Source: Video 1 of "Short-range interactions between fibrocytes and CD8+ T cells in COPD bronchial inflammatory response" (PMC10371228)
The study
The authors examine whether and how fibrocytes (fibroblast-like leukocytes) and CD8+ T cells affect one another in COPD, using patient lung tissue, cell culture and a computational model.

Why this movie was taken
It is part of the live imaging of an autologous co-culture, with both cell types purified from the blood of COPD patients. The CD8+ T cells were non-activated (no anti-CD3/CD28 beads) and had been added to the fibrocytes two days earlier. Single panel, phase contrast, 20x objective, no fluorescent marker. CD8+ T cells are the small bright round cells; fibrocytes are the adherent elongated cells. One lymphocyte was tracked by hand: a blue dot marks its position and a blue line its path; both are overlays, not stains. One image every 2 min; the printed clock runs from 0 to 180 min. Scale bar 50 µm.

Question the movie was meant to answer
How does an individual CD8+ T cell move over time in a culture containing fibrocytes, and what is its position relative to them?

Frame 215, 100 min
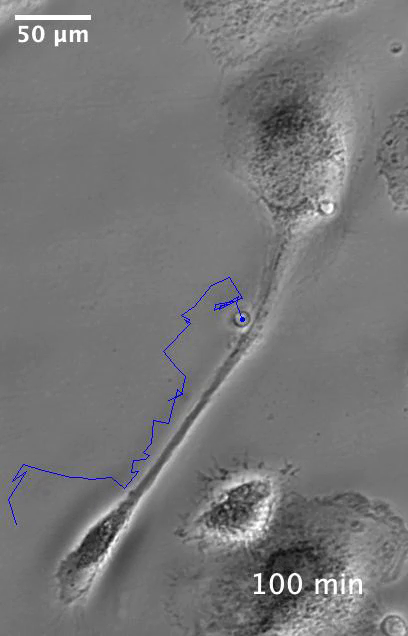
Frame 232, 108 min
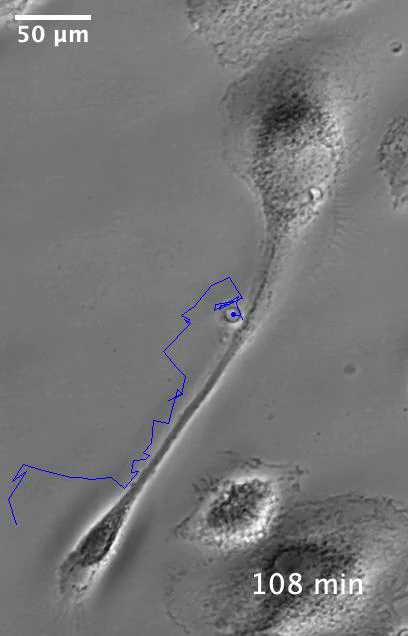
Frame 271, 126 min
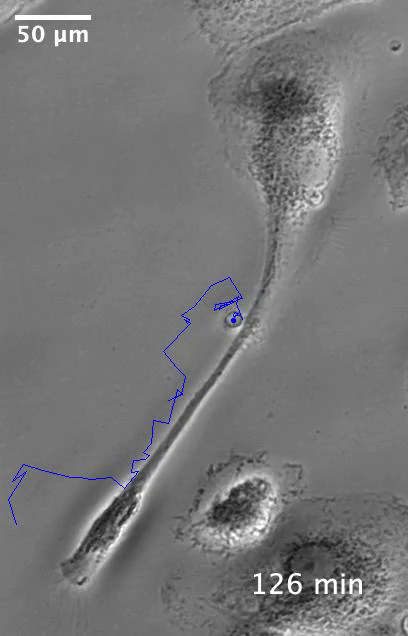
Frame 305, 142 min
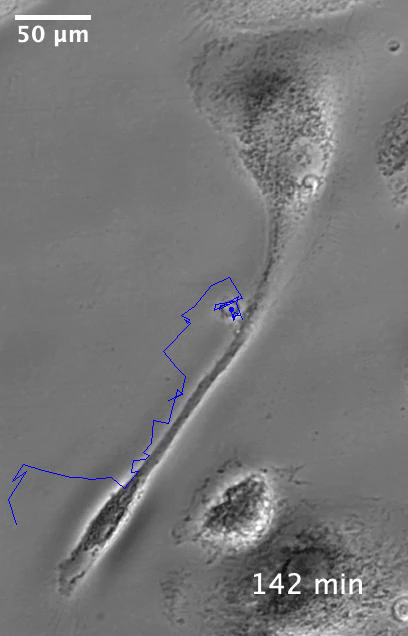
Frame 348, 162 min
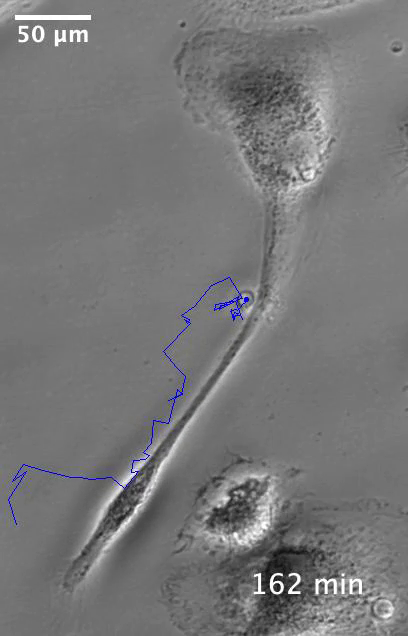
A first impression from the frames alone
Dense spindle travels up the process and leaves a thin tail: second cell using the process as a track, or a distant second nucleus. Seen: the compact body, at first a terminal bulb, becomes a bipolar spindle. Its dense contents move tens of micrometres up the process toward the lamella, leaving a thinning tail, while the broad lamella holds its own pale nucleus-like oval far away. Known: migrating cells can move a nucleus and cytoplasm forward during rear retraction, and cells can crawl along other cells. Inference: if the oval is a nucleus, the spindle is either a separate cell crawling along another's process, one of two cells still joined by a long bridge, or part of a binucleate or fusing cell. A one-cell rear retraction fits less simply, because a nucleus would already be at the front. The notes raised cell number; the bridge or fusion reading is added here.

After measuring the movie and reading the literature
Fibrocyte body glides up its long process
In one filmed example, a compact cell body slid about 75 µm along a long thin process towards a spread cell; the most likely reading, not proven, is a separate elongated cell pulling its body forward along its own arm, a movement already known in other cell types.

The deciding test, a nuclear and membrane label, does not exist for this movie. How many cells are involved is therefore an inference, and there is only one event in one real movie.

What is seen: a compact body at the lower end of a long process moves about 75 µm along it in 180 min, slowly at first (0.1 µm/min), then faster (0.5, finally about 1.1 µm/min). It narrows from about 17 to 12 µm and stretches from about 21 to 50 µm. The tail thins and its tip retracts about 16 µm but stays attached. A compact neighbour stays within about 3 µm and background drift is small, so this is not stage drift. The first reader's observation is confirmed.

Whose process is it? A ruffled cuff lies where the smooth process meets the granular trunk of the spread cell. Measured on the side free of the tracked T cell, it advances about 19 µm towards the spindle in the first 52 min and then goes back about 37 µm. While it advances, granules just above it show no net movement, as expected if a cell edge extends while its contents stay put. Granule contrast is higher above the cuff in five of five time bins, and late on a dark rope runs beside a pale flap. I infer two cells: a bipolar one owning the process and tail, and a spread one whose trailing edge is the cuff, at about 60%.

Against this: a ruffle can travel along one cell, contrast would differ between a wide trunk and a thin process anyway, and granules below the cuff are too faint at 2 min sampling to show whether anything crosses it. The lamellar oval, a possible second nucleus, is not visible at 0-30 min and lies beside an attached round cell. No nucleus is resolved in the spindle.

The first reader's two-body idea is therefore favoured. Its further suggestions, a foreign track or a bridge/fusion, have no direct support but remain possible (about 12-13% each). What drives the movement was not tested, including any role of the T cells.

The nearest paper I opened describes Schwann cells whose nucleus travels more than 100 µm along a process while the back part retracts (PMC3522601); neurons do something similar (PMC3062553). The source paper shows this field in Figure 3C with one 'Fibrocyte' arrow and plots only the T cell; the passages read do not mention the body movement. The one other movie opened is a simulation. This is one more example of a known behaviour, of low interest.

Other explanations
(a) Two bodies in one cytoplasm (binucleate, incomplete division or fusion), about 13%. For: continuous look; the bodies come closer. Against: cuff edge behaviour; no merger in 180 min. Not tested: dye or bleaching.
(b) Spindle crawling on a process that belongs to the lamellar cell, about 12%. For: same geometry. Against: at 0 min the bulb is continuous with the process at its end, and behind the spindle only its own tapering tail is seen. An overlying process would be hard to see, so this is weak.
(c) One cell with its only nucleus in the spindle, the oval being a vacuole or clear zone next to the round cell, about 12%. For: oval not seen before about 50 min and beside that cell. Against: it persists to 180 min with specks; the cuff.
(d) Cytoplasmic bolus without nucleus, about 3%. Against: size and coherence (12-17 µm wide). A nucleus is not seen, so not excluded.
(e) Drift, focus or overlay artefact, under 1% for the movement.

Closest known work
Nearest: PMC3522601 (opened, passages): Schwann cells send out one long process, the nucleus moves from one end to the other over more than 100 µm, and the back part retracts. Same: body moves along an existing process, rear retracts. Differs: cell type; single-cell assays there, a touching neighbour here. What is left as new: one unlabelled example in a fibrocyte culture.
PMC3062553 (opened, passages): neurons extend a leading process, then the soma follows; blocking dynamin leaves trailing processes. Differs: cell type and repeated cycles.
PMC2841180 (opened, passages): fibrocytes are spindle-shaped and those grown without serum round up in serum; no time-lapse body translocation in those passages.
PMC9035892 (not opened; abstract): monocytes/macrophages can fuse; only makes the fusion rival possible.
PMC3526791 (not opened): fibrocyte migration and an ion channel.

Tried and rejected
Neighbour dark-centroid control: moved by tens of µm because a third cell spread into the crop; replaced by registration. Cuff detectors in checks failed on threshold; two-sided tracking was affected by the T cell late; the one-sided version is kept. First claim that the tail tip stays put: wrong, it retracts about 16 µm. First claim that the mass stays roughly 50 µm long: wrong, it lengthens from about 21 to 50 µm. Nucleus in the spindle: not resolvable. Granule exchange across the cuff: undecided. Searches 12, 13, 18-20, 22-24, 31, 32 found no fibrocyte time-lapse of this kind.

